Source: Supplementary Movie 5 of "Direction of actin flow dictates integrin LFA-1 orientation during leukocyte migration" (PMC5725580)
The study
The authors insert GFP into the integrin LFA-1, an adhesion receptor, and use fluorescence polarization microscopy to ask whether LFA-1 has a particular orientation on the surface of migrating Jurkat T cells (a human T cell line).

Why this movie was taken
It shows a cell expressing GFP in the cytoplasm, not fused to the integrin, for comparison with the GFP-LFA-1 fusions. The live cell migrates on glass coated with the LFA-1 ligand ICAM-1 (10 µg/ml). It is imaged by emission anisotropy TIRF microscopy, which excites GFP near the coverslip with polarized light and records emission parallel and perpendicular to that polarization. Colour is a heat map of the anisotropy calculated from the two, not of GFP brightness; no colour key is visible in the two frames seen. Background is masked black. Single panel, labelled 'Cytoplasmic GFP'; one frame per 15 s, clock 0 to 300 s at upper left. Scale bar 5 µm.

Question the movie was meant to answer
How is the emission anisotropy of cytoplasmic GFP distributed across a migrating cell, and does it vary with position or time?

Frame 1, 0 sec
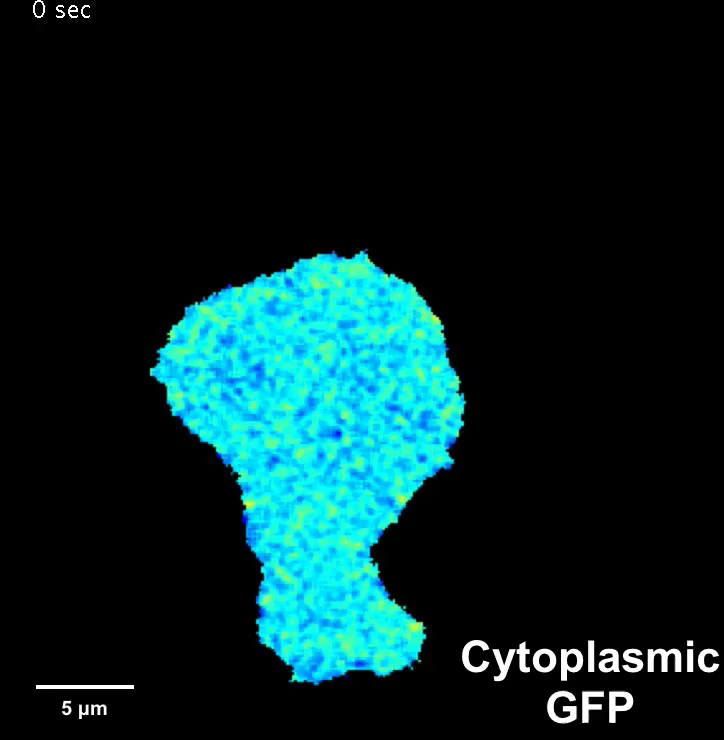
A Jurkat T cell crawls by pushing out an actin-rich lamellipodium at its front and pulling in its rear, while LFA-1 couples the actin flowing back from the leading edge to ICAM-1 on the glass. If that coupling holds integrins at a common angle, a GFP rigidly attached to LFA-1 should be aligned too, and its anisotropy should vary with the direction of the cell edge relative to the excitation polarization. In this cell GFP is free in the cytosol. Soluble GFP turns in about 16 ns even in dilute buffer [PMC7840444], slower than its few-nanosecond lifetime, so it keeps much of the polarization even though its molecules point in all directions. The control therefore asks whether cell shape, edges or movement alone can create an anisotropy pattern.

The cell is already spread and polarized, about 22 µm long, with a broad lobe joined through a narrower waist to a smaller end. The broad lobe is probably the lamellipodium and the small end the trailing rear, though one frame cannot show direction. Anisotropy is similar in lobe, waist and small end, as expected for randomly oriented GFP, and the fine mottling is probably photon noise. The margin is not quite neutral: it reads slightly low on one side of the cell and slightly high on the opposite side. Aligned GFP should give two opposite, parallel edges the same value, so this one-sided offset more likely comes from imperfect overlay of the two polarization images.

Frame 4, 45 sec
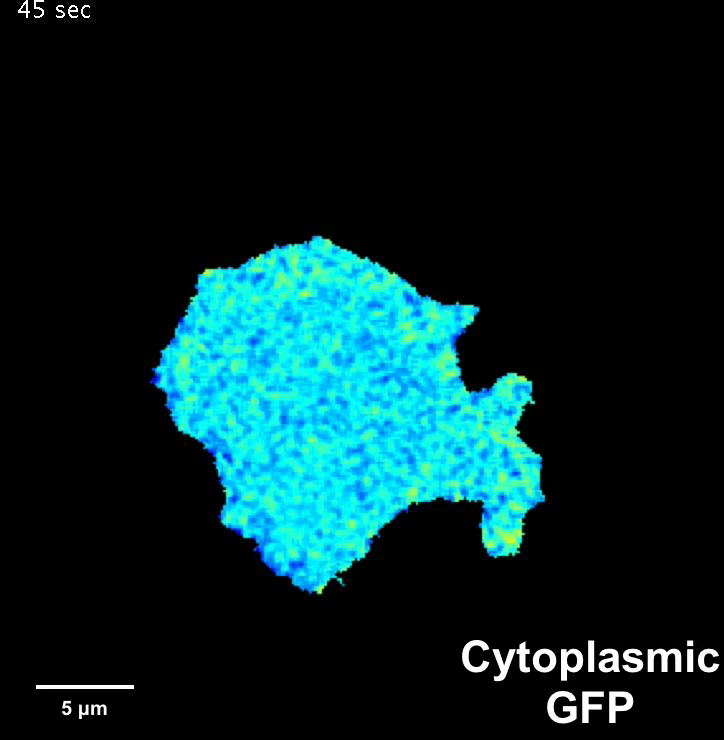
The cell is pulling in its small end and opening a new protrusion from its flank, so it is reshaping and perhaps starting to turn. The small end withdraws about 4.5 µm and loses its waist, fastest in the last 15 s, which supports calling it the rear. Myosin II contraction and release of LFA-1 from ICAM-1 probably drive this. Meanwhile the broad lobe's far margin gains less than 1 µm. A nub on the flank lengthens into a narrow arm by 30 s, then widens and splits into lobes by 45 s, probably as branched actin polymerization spreads from its tip. A separate pointed spike, about 2 µm long, appears farther forward on the same flank by 45 s.

Through these changes, the anisotropy of free GFP stays similar across the cell body, with no band following the advancing or retracting edges. The narrow arm reads slightly higher than the body at 30 and 45 s, most clearly in one of its lobes, by somewhat less than the pixel-to-pixel scatter. The retracting margin reads slightly lower, on the side that was already low at the start. The side offset fits imperfect alignment of the two polarization images; the arm's higher value could come from its thinness or weak signal, and does not establish GFP ordering.

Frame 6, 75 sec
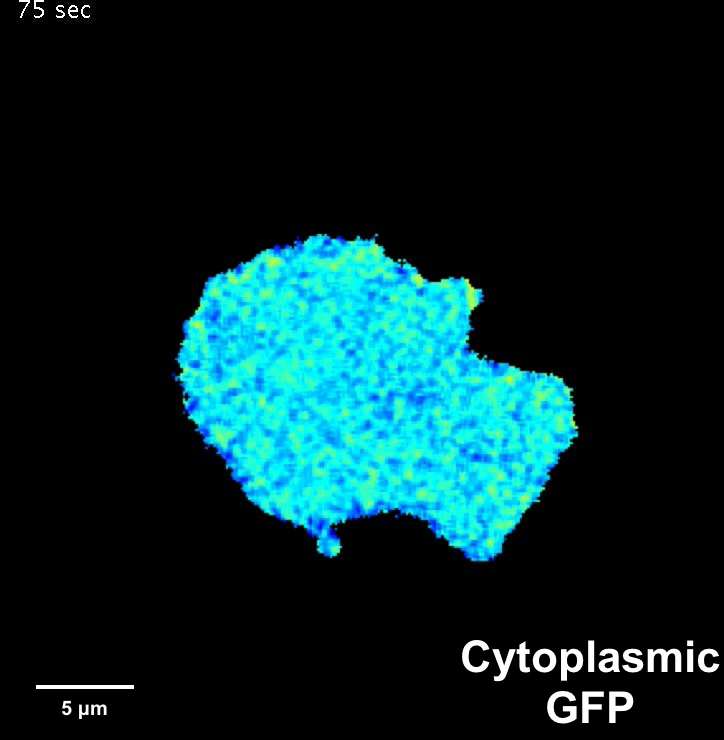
The cell is turning toward its flank: the lobed arm has become a broad protrusion while the old rear and the opposite side pull in. By 60 s the notch between the arm's lobes has filled, probably as branched actin networks merge into one sheet, and its outer margin advances about 1.7 µm by 75 s. The opposite margin withdraws about 1 µm, so the original broad lobe no longer looks like the sole front.

The rear margin retracts about 2.5–3 µm, but its tip stops after 60 s and remains as a small knob on a narrow neck. Residual LFA-1–ICAM-1 adhesion probably holds the knob while contraction draws in the cortex around it, although a small bleb is possible.

Free GFP in the new sheet comes close to the anisotropy of the older body. The arm's higher reading fades as the arm broadens, so it went with the narrow shape rather than with the direction of its edge; that fits thin-region or edge effects better than ordering. Low pixels remain on the same side of the cell as before, and one high patch sits on the small flank spike, but there is no continuous band.

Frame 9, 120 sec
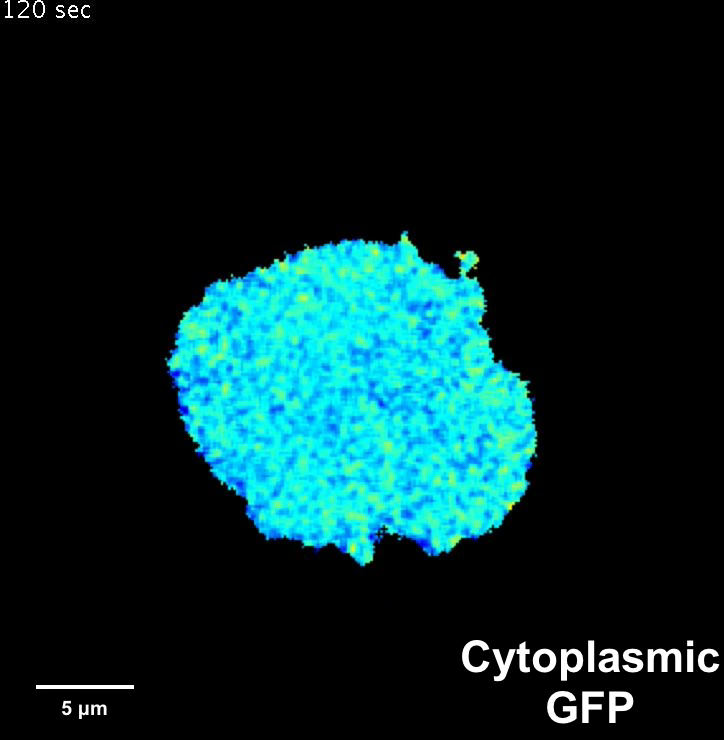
The cell is giving up its turn: the flank protrusion stalls and pulls back while the bays on either side of it fill, leaving a compact, rounded footprint with no clear front. The protrusion's outer margin withdraws about 2 µm, mostly in the last 15 s, so the advance described at 75 s was not sustained. Actin assembly there has probably fallen behind retrograde flow and contraction, although TIRF would also show an edge lifting off the glass as withdrawal.

The rear knob is gone by 90 s, probably because its adhesion released. The old rear margin then spreads outward by about 1 µm, with a new spike by 120 s, so "rear" no longer fits that region. A small knob also appears on the flank spike; filopodium-like protrusion or a bleb is possible.

Free GFP keeps the same mottled anisotropy in filled bays, withdrawing protrusion and body. Single bright and dark specks come and go, as noise would, but the margin keeps its bias: low along one side of the cell, high along the opposite side, as at the start. The bias stays put while the edges beneath it advance, stop and retreat, so it belongs to the image rather than to the cell's migration, and again fits imperfect overlay of the two polarization images better than aligned GFP.

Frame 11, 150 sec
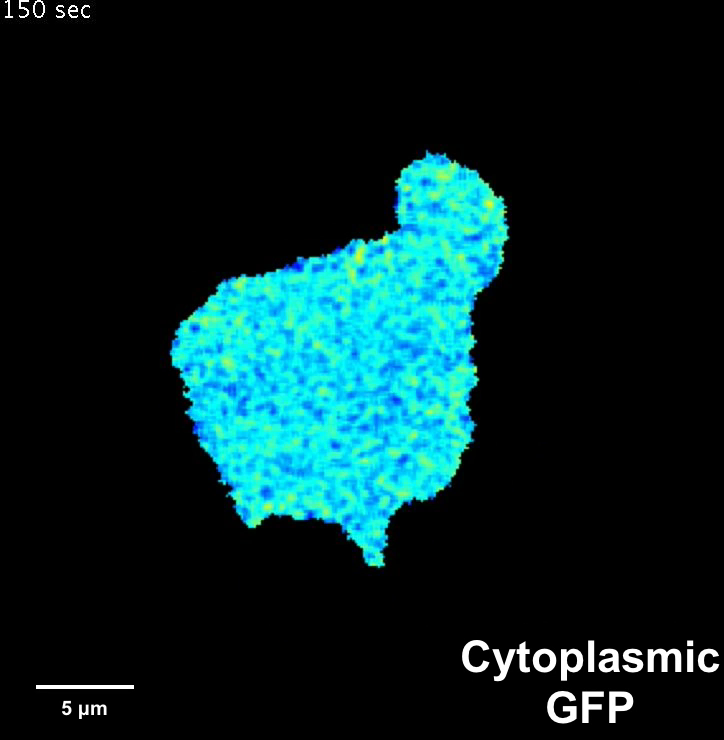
The cell is breaking its rounded symmetry and building a new front where the small knob stood on the flank spike. This extension advances about 5 µm in 30 s. It starts angular and narrow, then widens into a rounded lobe about 5.5 µm across. The early angular shape and continued widening favour branched actin growth over a simple bleb, although cytoplasmic pressure could be helping to push it.

The flank protrusion keeps collapsing as its outer margin withdraws about 3 µm, and the margin opposite the new lobe also pulls in. One spike there holds its tip nearly still while its base recedes, leaving a tail about 2.5 µm long. Remaining LFA-1–ICAM-1 bonds probably anchor that tip against myosin contraction, so the cell may now have a new front–rear axis.

Free GFP fills the new lobe and tail with mottled anisotropy close to that of the body. The lobe averages slightly higher, but by little more than similar margins elsewhere on the cell, and a higher patch at its base midway does not persist. Low pixels lie on the lobe's inner side, the same side as before. Rapid repolarization therefore adds no clear pattern of its own.

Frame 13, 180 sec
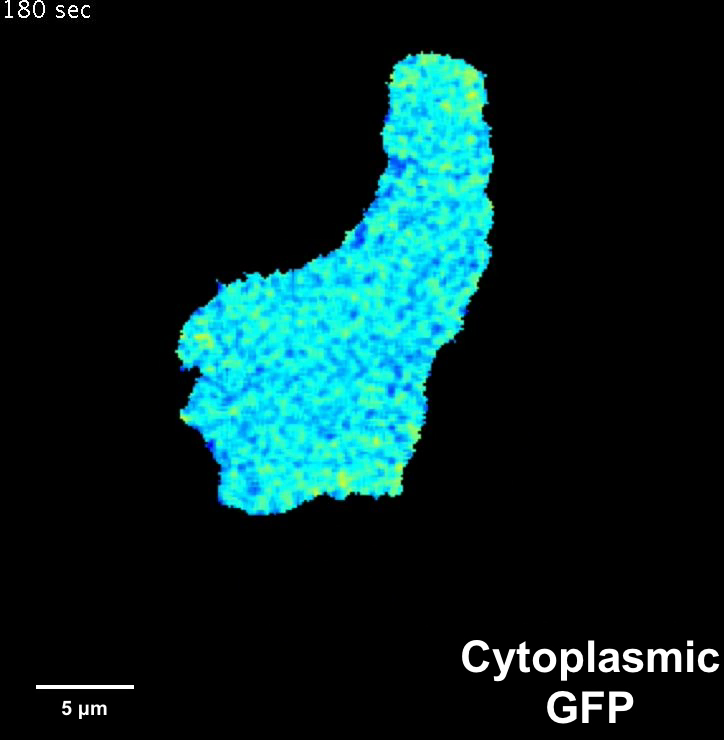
The cell strengthens its new axis, extending the new lobe into a long, broad leading arm while it pulls in its rear and one side. The front advances about 5 µm in 30 s, faster in the first half, when its tip is pointed. It then broadens to nearly 5 µm across, supporting sustained branched actin growth gripping ICAM-1 through LFA-1 rather than a transient bleb.

The rear tail shortens and disappears, probably because its LFA-1 bonds released under myosin contraction. The flank behind the arm moves inward by more than 2 µm, so the cell is elongating, but the broad rear margin has withdrawn by only about 1 µm and much of the body has yet to follow.

Free GFP keeps its mottled anisotropy, but the arm's end now reads higher than the body at both 165 and 180 s, by up to about the pixel-to-pixel scatter and more than noise would give over so large an area. Its outer side is also high and its inner side low. Alignment should give roughly parallel sides similar values, so imperfect image overlay probably explains the sides. It does not explain the end so well; a thin, dim sheet or uneven correction across the field could, and free GFP has no obvious way to become ordered there.

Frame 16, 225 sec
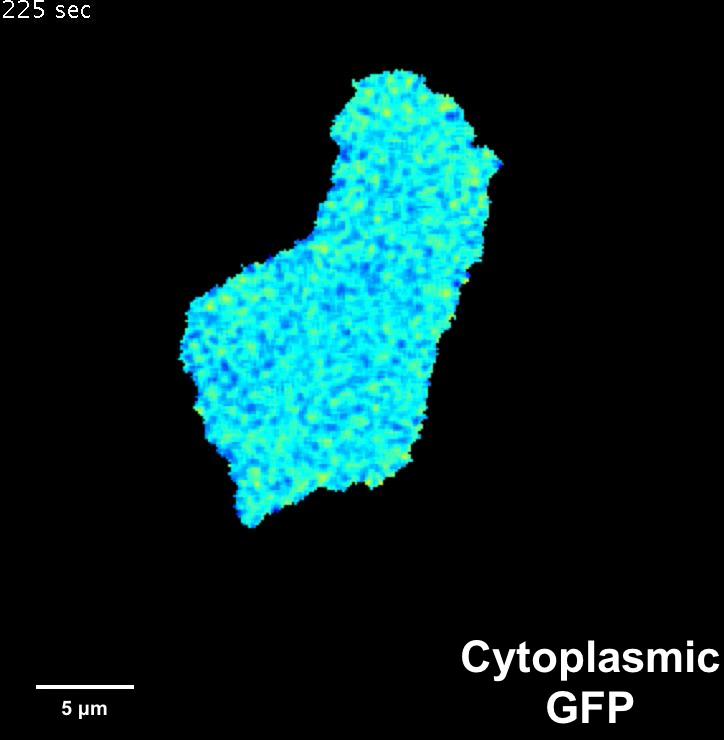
The cell loses its forward drive and spreads sideways, so the long arm becomes a broad sheet. Its tip gains about 1 µm by 195 s, then withdraws nearly 2 µm, mostly in the last 15 s. Meanwhile, the arm's inner margin advances about 2.5 µm and fills part of the bay. Actin assembly has probably shifted from tip to flank, with retrograde flow or weakened adhesion pulling the tip back; edge lift-off is also possible.

The broad rear narrows into a short point. A small knob emerges there at 210 s and is absorbed into the point by 225 s. It reaches beyond the earlier margin, so residual adhesion alone does not explain it; a bleb or pressing of the rear onto the glass could.

Free GFP remains mottled in body and rear, and the knob's high reading is gone by 225 s. The arm's end, however, keeps reading slightly higher than the body, most at 195 s and less by 225 s, both as it advances and as it withdraws. The value therefore does not follow the direction of edge movement; a thin, dim sheet or uneven correction across the field remains likelier than ordered GFP. The margin also stays low on one side of the cell and high on the other, as before.

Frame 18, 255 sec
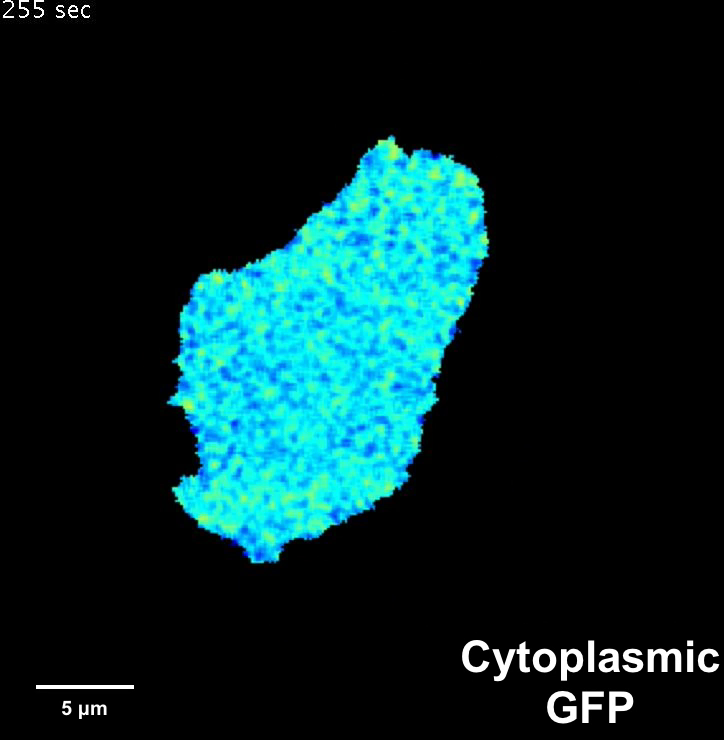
The cell is abandoning the arm and spreading at its former rear, so its polarity may be reversing. The arm's tip withdraws about 3.5 µm, roughly twice as fast in the last 15 s. That late rate, about 150 nm/s, exceeds the retrograde actin flow of roughly 17 nm/s measured in migrating Jurkat cells, and even the 115 nm/s or so seen when LFA-1's link to actin is mutated [PMC5062559]. Flow outpacing assembly is thus probably not enough; myosin contraction pulling back a weakly attached front, or an edge lifting off the glass, would fit better.

The old rear point at first only blunts. By 255 s it has broadened: a lobe pushes more than 2 µm out from its side and a short tip extends about 1.6 µm. Branched actin growth or pressure-driven spreading could produce this. A thin flank spike, probably a filopodium, appears by 240 s.

Free GFP still reads higher at the arm's end at 240 s, but this excess shrinks by 255 s as the arm draws in. The spreading rear reads slightly higher at 255 s, but its extending tip reads low, so no band follows the protruding edge. Thickness or weak signal remains a likelier cause than alignment.

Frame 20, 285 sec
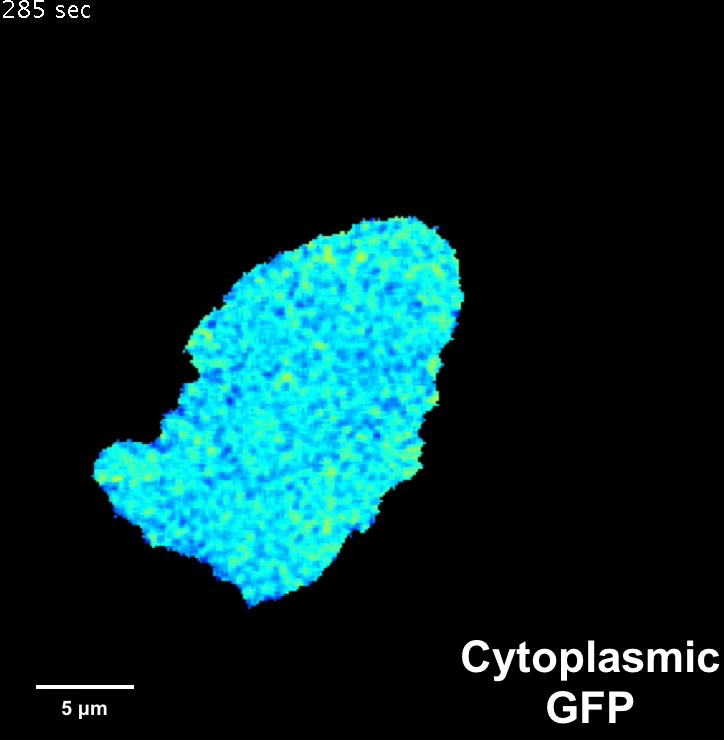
The cell now drives forward from its former rear, and the old arm draws in behind it, which strengthens the reading at 255 s that polarity is reversing. The arm's end rounds off and withdraws about 4 µm, faster in the first 15 s, probably as myosin contracts it and LFA-1 lets go of ICAM-1. The former rear advances about 2.3 µm and widens as the margins beside its tip fill out, favouring branched actin spreading over a local bleb. Its side lobe first merges with the flank, then reaches about 3 µm farther as a rounded lobe in the last 15 s; that burst could be actin growth or pressure-driven.

The higher anisotropy across this region at 255 s and the low tip have both gone. A thin row of low pixels lines the margin between lobe and tip, but the parallel margin across the cell does not match it, so image misregistration or weak edge signal is likelier than ordered GFP.

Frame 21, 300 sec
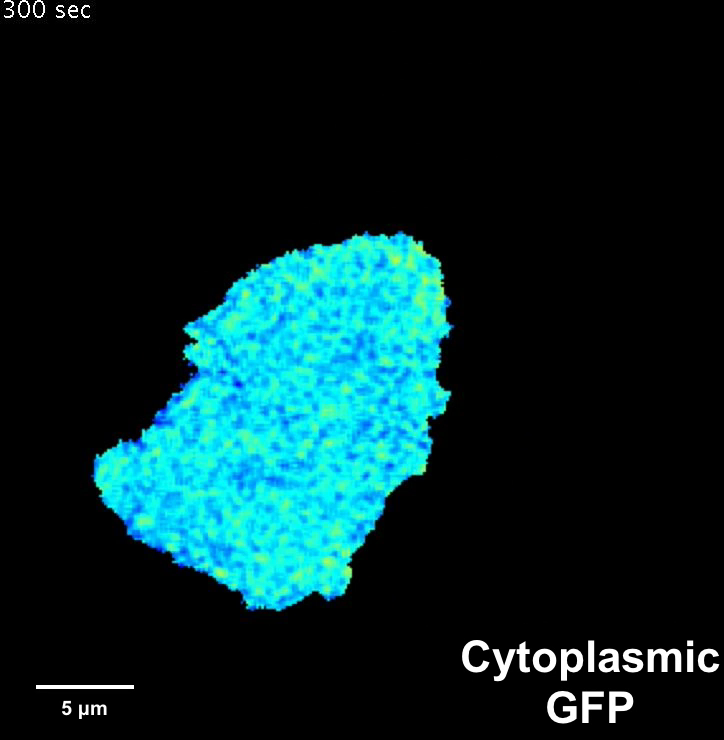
The cell continues its reversal by widening the new front rather than lengthening it. The side lobe gains no further reach, and the notch between it and the flank fills by about 1 µm, so its burst at 285 s is becoming part of a broader sheet. The front's tip also holds its position but broadens, while a small lobe beside it pushes out about 1.6 µm. Branched actin growth spreading sideways probably explains this. The old arm's end withdraws another 0.8 µm or so, more slowly than before, and short spikes left along its sides may mark lingering LFA-1 adhesions or small filopodia.

Free GFP fills the new sheet with the same mottled anisotropy as the body. Low pixels persist along the lobe side, and a slightly higher patch lies on the arm's opposite margin. This is the same low-side, high-side offset that the margin has carried since 0 s, through every change of leading edge. Opposed values on parallel edges fit imperfect overlay of the two polarization images better than alignment. The arm's end, clearly higher around 195 s, now differs little from similar margins. Over 300 s of repeated repolarization, cytoplasmic GFP thus shows no pattern that follows the axis of the edge or the current front, as expected for randomly oriented molecules; what persists is small and tied to the image.

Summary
A migrating Jurkat T cell normally couples actin-driven protrusion at one end to myosin-driven retraction at the other, with LFA-1 gripping ICAM-1. This cell repeatedly changes which margin leads. It starts polarized (0 s), withdraws its narrow end and spreads from its flank (by 75 s), then abandons that protrusion and rounds up (120 s). A new front then grows from a small flank spike into an arm reaching about 11 µm beyond it (180 s). The arm widens, stalls and retracts, while the former rear spreads (255 s) and becomes the broad leading side (300 s). Branched actin growth, myosin contraction and changing LFA-1 adhesion probably drive these events, but none was imaged. Free GFP enters every protrusion as it forms. Because its molecules point in all directions, its anisotropy should not report cell geometry, and it stays finely mottled and nearly uniform; only small offsets at margins and at the ends of narrow protrusions stand out.

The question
Cytoplasmic GFP anisotropy is nearly uniform in space and time. The whole-cell mean wanders by only about a quarter of the pixel-to-pixel scatter, without a trend, and the interior shows almost no gradient. Two small departures are real. The margin reads low on one side of the image and high on the opposite side in all 21 frames, with an amplitude near half the pixel scatter; averaged over the movie, it shows no fixed two-fold dependence on edge direction, which alignment would give. Also, narrow protrusions read slightly higher: the flank arm at 30–45 s, and the long arm's end most clearly at 165–240 s. The GFP-LFA-1 movie, on what looks like the same colour scale, has a rim raised above the interior about four times as much. The movie supports the control, but it shows one cell without a colour key and cannot itself show that LFA-1 is oriented.

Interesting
The cell extends long protrusions, and its footprint's centre strays nearly 8 µm, yet ends only about 2 µm from its start. Fronts may form faster than adhesions stabilize them. The small net displacement is clear, the cause uncertain; varying ICAM-1 density or adding a chemokine, with actin and LFA-1 imaged, would test it.

The arm arises from a flank spike already present at 45 s, about 90 s before it becomes the front. The spike could seed polarity through local Rac activity, or its position could be chance. I am moderately sure of the link in place, but not of cause; a Rac sensor and local photoactivation would test it.

The one-sided margin offset keeps its direction while the cell turns, so noise cannot explain it. Misregistration of the two polarization images is likeliest, one-sided illumination possible. The arm's higher end is harder to explain: a thin, dim sheet, less energy transfer between GFPs or uneven correction across the field could do it. Bead calibration, sub-pixel realignment, rotating the polarization and imaging GFP intensity would separate them.

